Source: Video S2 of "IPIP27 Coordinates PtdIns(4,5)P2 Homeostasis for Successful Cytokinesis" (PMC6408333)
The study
The authors use cultured Drosophila S2 cells and human cells to ask what the protein IPIP27 (dIPIP in flies), a binding partner of the inositol phosphatase OCRL, does in cell division. They deplete it by RNAi and follow the membrane lipid PtdIns(4,5)P2, actin and the division machinery.

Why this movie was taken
To follow two contractile ring proteins in living cells with and without dIPIP. S2 cells stably express myosin regulatory light chain (Spaghetti-squash)-GFP and anillin-mCherry. Top row: control; bottom row: dIPIP RNAi. In each row, left is myosin (grey), middle is anillin (grey), right is the merge (myosin green, anillin red). Anillin is in the nucleus between divisions; its presence outside the nucleus marks a dividing cell. DeltaVision fluorescence microscope, one frame every 12 min. Each row has its own clock, from the start of imaging: 24 to 264 min for control, 408 to 648 min for dIPIP RNAi. No scale bar is shown on the frames.

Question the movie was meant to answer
Where are myosin and anillin as cells divide, and does this differ between control and dIPIP-depleted cells?

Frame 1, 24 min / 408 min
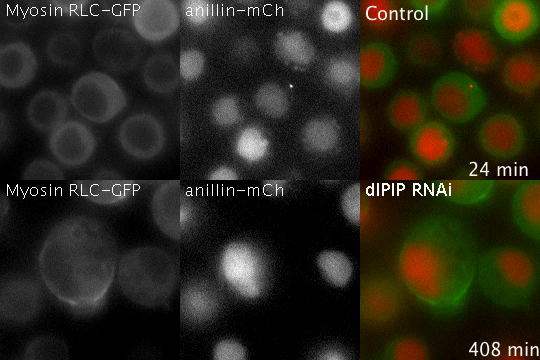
Each S2 cell carries the machinery to cut itself in two. At anaphase, RhoA signalling at the equator normally activates myosin II, which pulls on actin, while anillin links myosin, actin, septins and the PtdIns(4,5)P2-containing membrane. Because anillin is stored in the nucleus between divisions, it reaches the cortex only once the nuclear envelope opens. OCRL removes PtdIns(4,5)P2, and its partner dIPIP may help restrict that lipid, so the test is whether losing dIPIP misplaces the contractile proteins.

Most cells here are in interphase. In control cells anillin fills the nucleus, and myosin is spread through the surrounding cytoplasm with no equatorial band. A lone anillin dot just inside the edge of the central cell, away from its pointed tip, is probably a midbody remnant from an earlier division.

The large dIPIP-depleted cell also holds its anillin in a nucleus-like mass, elongated and lobed, so it does not appear to be dividing. Yet its myosin is enriched along one side of the cortex, at the base of a bulge, which suggests local contractility without anillin. Its size and lobed nuclear signal could reflect an earlier failed cytokinesis, but overlapping nuclei or a naturally large cell would look similar.

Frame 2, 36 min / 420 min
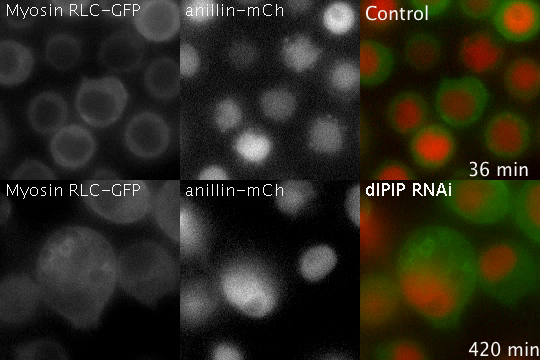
The dIPIP-depleted cell has lost its local myosin enrichment while still in interphase. The bright myosin line at the base of the bulge is gone. Myosin is now spread through the cytoplasm, excluded from a few round, probably vacuolar compartments, and the former bulge has become a tapered end continuous with the cell body. Probably a short-lived patch of cortical actomyosin relaxed, letting cytoplasm flow into the bulge, though a focus shift could also hide a thin cortical band.

The anillin-filled nucleus has moved toward the tapered end, perhaps carried by that flow. It still retains anillin, supporting the view that this contractility was not cytokinesis. The darker area within it may be a nucleolus or a gap between overlapping nuclear lobes.

Control cells also remain in interphase, with nuclear anillin and no myosin ring. The central cell changes outline slightly, and its anillin dot is no longer visible; the probable midbody remnant may simply have left focus.

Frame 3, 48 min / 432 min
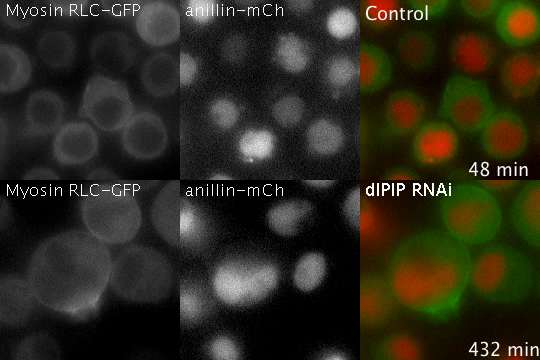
Myosin has gathered again at the cortex of the large dIPIP-depleted cell, still without entry into division. It forms a bright band along the side facing the small bulge, about where it was two frames ago, while anillin remains in the nucleus and does not join it. This return makes a recurring contractile cortex more likely than a single patch that relaxed for good. As the band reformed, the tapered end shortened and the nucleus moved back into the cell body, as expected if contraction pushes cytoplasm out of the bulge. Excess PtdIns(4,5)P2 could promote such activity, but neither the lipid nor RhoA is visible here, and blebs can cycle many times within 12 min.

The nucleus is now clearly two-lobed, fitting either one deformed nucleus or two touching nuclei.

Control cells remain in interphase, with no myosin band. A small anillin dot beside one nucleus is probably a midbody remnant.

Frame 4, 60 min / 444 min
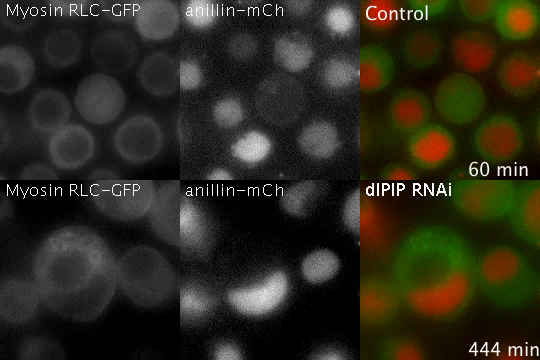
The central control cell has entered mitosis, the first to do so here. Its anillin has left the nucleus and spread faintly through the whole cell, while myosin now fills the former nuclear space, so the nuclear barrier has opened within the last 12 min. The cell has also lost its pointed outline and become round. Mitotic rounding usually relies on a stiffening actomyosin cortex and osmotic pressure. Neither protein marks an equator yet, as expected before anaphase, when RhoA normally becomes active there. Without a chromosome marker, prometaphase and metaphase cannot be told apart.

The large dIPIP-depleted cell is still in interphase and has again lost its myosin band, reinforcing the view that its cortical contractility is transient. Its anillin-filled nucleus is now a continuous crescent, curved around a round compartment lacking both proteins, probably a vacuole. This favours one deformed nucleus over two touching nuclei, although a different focal plane could contribute to the change.

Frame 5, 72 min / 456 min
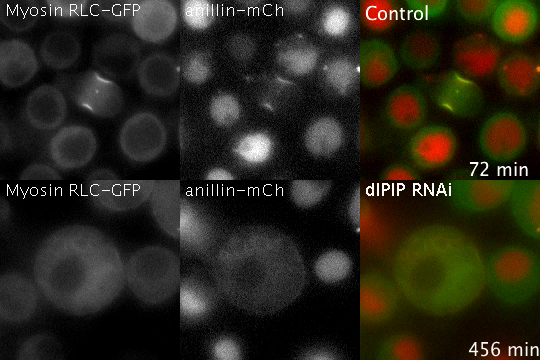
The central control cell has gone from no visible equator to assembling its contractile ring within 12 min. Myosin is concentrated in two bright arcs on opposite sides of the cortex, with fainter anillin at the same places, as expected for a ring cut in optical section. This implies that anaphase has begun and that RhoA is probably active at the equator. The small myosin spot between the arcs could be part of the ring or central-spindle material. One half of the cell is dimmer, perhaps because it lies out of focus.

The large dIPIP-depleted cell has now entered mitosis. Its crescent of nuclear anillin has dispersed through the cell, which has become round as its tapered end was absorbed. Myosin is also diffuse, without an equatorial or misplaced cortical band, so this cell resembles the control one frame earlier. The compartment excluding both proteins persists after nuclear opening, supporting a vacuole. Depletion has therefore not prevented mitotic entry or rounding here; its effect on ring placement remains untested.

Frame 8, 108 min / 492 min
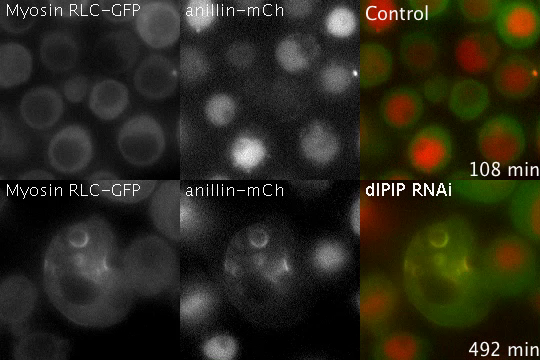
The dIPIP-depleted cell has begun building contractile machinery, but partly in the wrong place, and internal recruitment came first. While the cell was still round with no marked cortex, anillin gathered around small vesicle-like compartments in one half of the cytoplasm, reaching two to three times its level elsewhere by 480 min, with only slight myosin enrichment. Both proteins now concentrate at two roughly opposite cortical sites, the stronger beside an indentation, consistent with anaphase and the start of a furrow. Both also coat a small internal compartment and form patches inside the cytoplasm. In S2 cells lacking dOCRL, PtdIns(4,5)P2 on enlarged endosomes recruits cytokinesis proteins [PMC8523718]; losing dIPIP probably does the same here, although the lipid is not visible. The larger vacuole has no comparable coat, so recruitment is selective.

The control cell completed its furrow within about 12 min of ring assembly, gathering both proteins into one spot between the daughters, probably a nascent midbody. Its daughters then rounded up, and myosin exclusion suggests re-formed nuclei, though anillin remains faint there. The spot has disappeared from view, so abscission cannot be judged. The depleted cell took longer to reach ring assembly, but one cell per condition does not establish a delay.

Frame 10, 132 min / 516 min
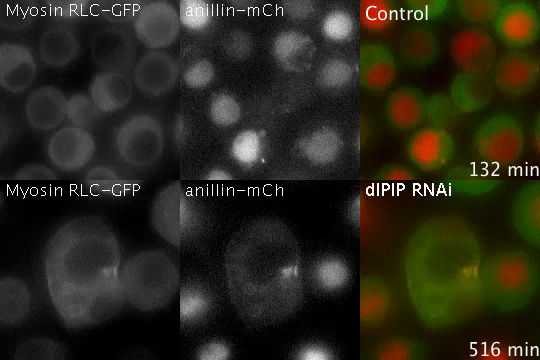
The dIPIP-depleted cell has failed to turn its contractile machinery into a productive furrow. Myosin and anillin first gathered strongly on one side, with strands reaching inward from an indentation. They have now shrunk to a short cortical line and an adjoining internal patch, while the indentation has flattened and the opposite cortex carries only weak myosin. A one-sided assembly probably lacks the continuous ring needed to pull the equator closed, or its anchorage to the membrane is weak. The control cell furrowed within about 12 min, whereas this one remains undivided at least 24 min after assembly began.

The large unlabelled compartment, probably the vacuole, became dumbbell-shaped at 504 min, spanning both halves with its narrow waist beside the contractile patch, and now lies rounded in the other half. It may have been squeezed across the equator, where it could obstruct a furrow; two separate compartments in one plane would look similar. The coat on the small internal compartment disappeared within 12 min, so that recruitment was transient or it left focus, while other small compartments now carry faint outlines of both proteins. Anillin has not visibly concentrated in a nucleus.

The control daughters remain separate bodies with myosin-free, nucleus-like areas and only faint anillin.

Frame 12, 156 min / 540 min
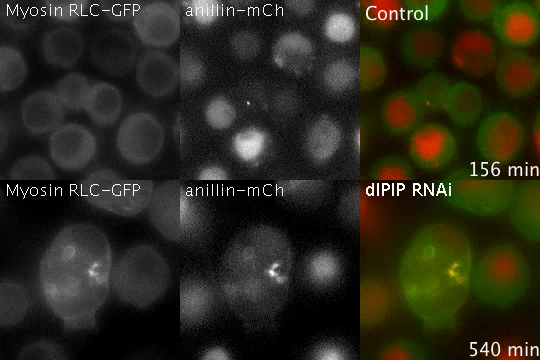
The dIPIP-depleted cell is now concentrating contractile proteins inside its cytoplasm instead of closing an equator. The short cortical line has gone: myosin and anillin first condensed into a compact focus close under the surface, then opened into a bright branched structure about a quarter of the cell's width inside it. The nearby cortex is smooth, so any force made there is probably poorly coupled to the plasma membrane. Both proteins also outline a small round compartment elsewhere, anillin only weakly, suggesting that internal membranes are recruiting them, perhaps through misplaced PtdIns(4,5)P2. The large vacuole is no longer evident in this plane, which weakens the idea that it is simply blocking the furrow. Instead, a myosin-poor area has appeared toward each pole, clearer in one half, without anillin enrichment; these are probably nuclei starting to re-form. A blunt protrusion at one pole is probably a bleb released by cortical tension.

In the control pair, two faint anillin spots lay near the junction, one with some myosin. Then a sharp anillin dot without myosin appeared at one daughter's edge, away from its sister, leaving only a faint spot between them. The junctional spot better fits the midbody. The sharp dot may be a remnant inherited from the mother or anillin shed from the midbody ring, as described in S2 cells [PMC7575755]; abscission is not directly visible. The other daughter's nucleus-like area holds faint anillin.

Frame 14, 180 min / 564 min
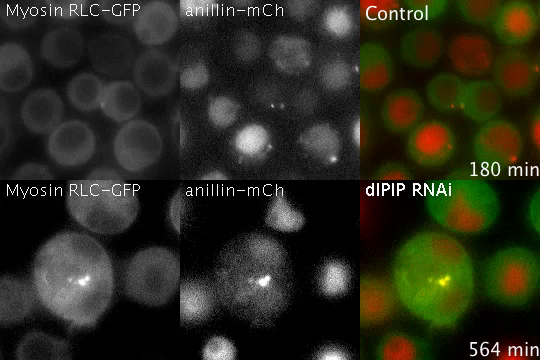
The dIPIP-depleted cell is leaving mitosis without having divided. Two myosin-poor areas with slight anillin enrichment now lie on either side of the internal contractile material, probably daughter nuclei re-forming and importing anillin inside one shared cytoplasm. If so, chromosome segregation and nuclear reassembly have run ahead without cytokinesis, and the cell is becoming binucleate.

The branched structure first broke into several foci beside a small compartment outlined by myosin and anillin. It then condensed into a compact cluster deeper inside, with no link to a furrow and no visible coated compartment beside it. Contraction of a network cut off from the cortex, perhaps gathering internal membrane, would explain this. The whole row's contrast rose, so the brighter cluster need not mean more recruitment. The polar protrusion has largely retracted, fitting falling cortical tension.

The control daughters stay separate, each with one nucleus-like area. Two anillin dots between them, one carrying myosin, may be midbody-derived, but abscission remains unproven.

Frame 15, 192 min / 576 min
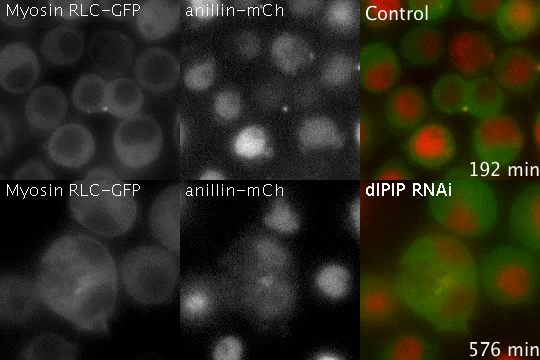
The dIPIP-depleted cell is dismantling its internal contractile cluster as it returns to interphase with two nuclei. Myosin and anillin in the compact cluster have faded to a diffuse patch with a few weak threads, while neighbouring nuclei keep strong anillin, so the row's lower contrast alone does not explain the loss, though some defocus may contribute. RhoA activity normally falls at mitotic exit, which would let such a network come apart. The nucleus-like areas on either side now exclude myosin more clearly, especially the lower one, and both hold modest anillin. This strengthens the case for re-formed nuclei sharing one cytoplasm. The cell has also lost some of its roundness and drawn out a small point at one pole, as expected when mitotic cortical tension relaxes. No furrow remains.

The control daughters lie close together, each with one nucleus. A single dot carrying both proteins at their junction is probably the midbody or its remnant, so whether abscission is complete remains unknown.

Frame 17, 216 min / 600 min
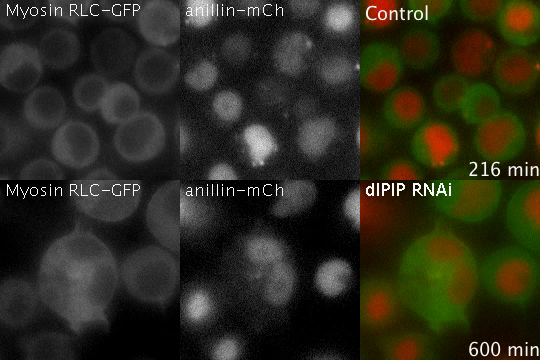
The dIPIP-depleted cell is now almost certainly binucleate. Anillin has accumulated in two rounded nuclei that exclude myosin, while its cytoplasmic haze has thinned. Both sit in one continuous cytoplasm with no furrow between them, so nuclear import has recovered although cytokinesis failed.

The internal contractile cluster shrank first to a short anillin streak beside the lower nucleus and then to a barely visible trace, leaving only diffuse myosin nearby. This gradual loss supports disassembly, as expected if RhoA activity falls after mitotic exit. The nuclei have moved together until they nearly touch, perhaps because the material between them dispersed or because microtubules draw them inward. The cell has also extended thin, pointed protrusions at both poles, suggesting renewed spreading or adhesion.

The control daughters remain separate, each with one faintly anillin-positive nucleus. Their junctional dot carried both proteins for another 12 min, then nearly vanished; it may have been disassembled or left focus, so abscission remains unproven.

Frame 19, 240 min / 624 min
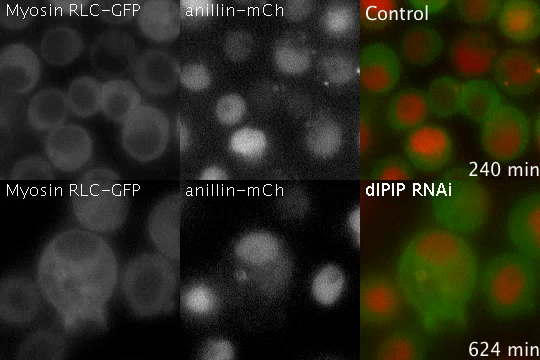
The dIPIP-depleted cell stays binucleate in interphase, yet a remnant of its contractile material persists on an internal compartment. The trace left near the nuclei last time has resolved, faintly at first and now clearly, into a small ring of anillin with some myosin at the same spot. This corrects the earlier reading of near-complete disassembly: most of the cluster dispersed, but some protein probably remained on, or was recruited again to, a small vacuole. Anillin binds PtdIns(4,5)P2, so lipid lingering on that membrane could hold it outside the nucleus, though the lipid is not visible.

The upper nucleus is sharply outlined, whereas the lower has become a dim blur partly behind it. It has probably shifted out of focus rather than lost its anillin. One pole has withdrawn its thin protrusion; the other keeps a broad, pointed extension.

The control daughters remain separate. Their junctional dot became visible again and is now faint, so its earlier near-disappearance was probably a focus effect, and a midbody or remnant persists.

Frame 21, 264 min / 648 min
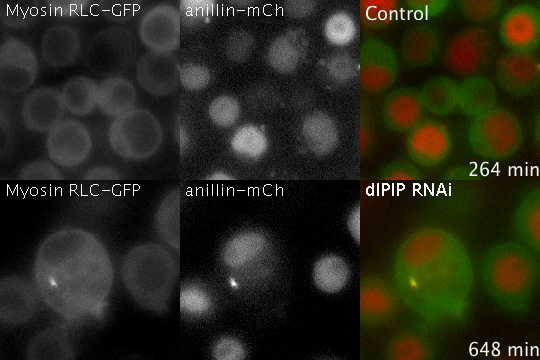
The dIPIP-depleted cell ends the movie undivided, with its leftover contractile material packed into one dense internal body. The small anillin ring closed into a spot within 12 min, then became a bright, short streak carrying both anillin and myosin. Nuclear anillin did not brighten in parallel, so row contrast cannot explain this, although the ring turning or coming into focus could contribute. Probably the actomyosin coat contracted and collapsed the small compartment, or its proteins aggregated into a stable, midbody-like remnant without a bridge. Such condensation in interphase weakens the idea of a remnant that was merely slow to disperse.

The streak lies inside the cell near one side, with no furrow beside it. The upper nucleus stays distinct and the lower one dim, fitting a binucleate cell with one nucleus out of focus. The polar extension has shortened.

The control daughters remain separate, each with a faint nucleus. Their junctional dot is no longer evident, so abscission remains unproven.

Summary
S2 cells store anillin in the nucleus. Once the envelope opens, it joins myosin at the equatorial cortex, and the ring must stay coupled to the membrane to close. The control cell released anillin by 60 min, concentrated both proteins at opposite equatorial sites by 72 min and furrowed within about another 12 min. Its daughters stayed separate to 264 min, with a probable midbody dot between them (192 min), though abscission was not proven.

The dIPIP-depleted cell, vacuolated and with a crescent nucleus at 444 min, entered mitosis by 456 min. Anillin gathered around small internal compartments by 468–480 min, before any visible cortical band. By 492 min both proteins were at the cortex and also on an internal compartment. The assembly became one-sided (504–516 min), then left the surface as a branched structure (540 min) and an internal cluster (564 min). Two nuclei re-formed in one cytoplasm, almost certainly binucleate by 600 min. Residual protein later formed a small ring (624 min) and a dense internal streak (648 min).

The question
Partly answered. In the control, both proteins are diffuse in early mitosis (60 min), at the equatorial cortex during ring assembly (72 min), then in a dot between daughters (192 min). In the depleted cell anillin collects on internal compartments first; both proteins then reach the cortex, but unevenly, and also gather in cytoplasmic foci (492–576 min), and no furrow closes. The localisation difference is clear for these two cells. How common it is remains unknown, with one dividing cell followed per condition, and the depleted cell was unusually large and vacuolated beforehand. In a companion actin movie a depleted cell blebbed and constricted before ending binucleate, so failure can take another route. This movie does not show PtdIns(4,5)P2; another companion movie shows its sensor on internal membranes of depleted cells, which supports misplaced lipid here but does not prove it.

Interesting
1. In the depleted cell anillin was enriched two- to threefold in a vesicle-rich part of the cytoplasm at 468–480 min, when myosin there was raised only slightly. Internal membranes may capture anillin first and draw myosin in later. Confidence is good for the enrichment, low for the order, given one focal plane. Test with z-stacks of anillin, myosin and a PtdIns(4,5)P2 sensor at 1-min intervals.

2. The depleted cell enriched cortical myosin beside a bulge about twofold at 408 and 432 min, but not 420 min, while anillin stayed nuclear. dIPIP may restrain interphase contractility. Confidence is low: one cell, possible focus changes, and a control cell showed a short, much weaker cortical streak at 36 min. Test with fast imaging of RhoA and PtdIns(4,5)P2 sensors, with dIPIP rescue.

3. Anillin and myosin condensed into a dense internal body in interphase (648 min). A coated vacuole may have collapsed, or a midbody-like aggregate formed. Condensation is fairly certain, its cause is not. Test with z-stacks, PtdIns(4,5)P2 and septin markers, and Rho-kinase inhibition.

4. Control daughters kept nuclear anillin to 264 min at less than half their mother's level at 24 min, while neighbours changed by about 20% or less, arguing against bleaching. The depleted cell's clearer nucleus also recovered only about half its earlier brightness. Anillin may be degraded at mitotic exit, which needs Cdh1 in human cancer cells [PMC9950447]; incomplete import, dilution or focus could contribute. Confidence is moderate for the drop, low for degradation. Test by measuring whole-cell anillin in z-stacks with and without Fzr/Cdh1 depletion.

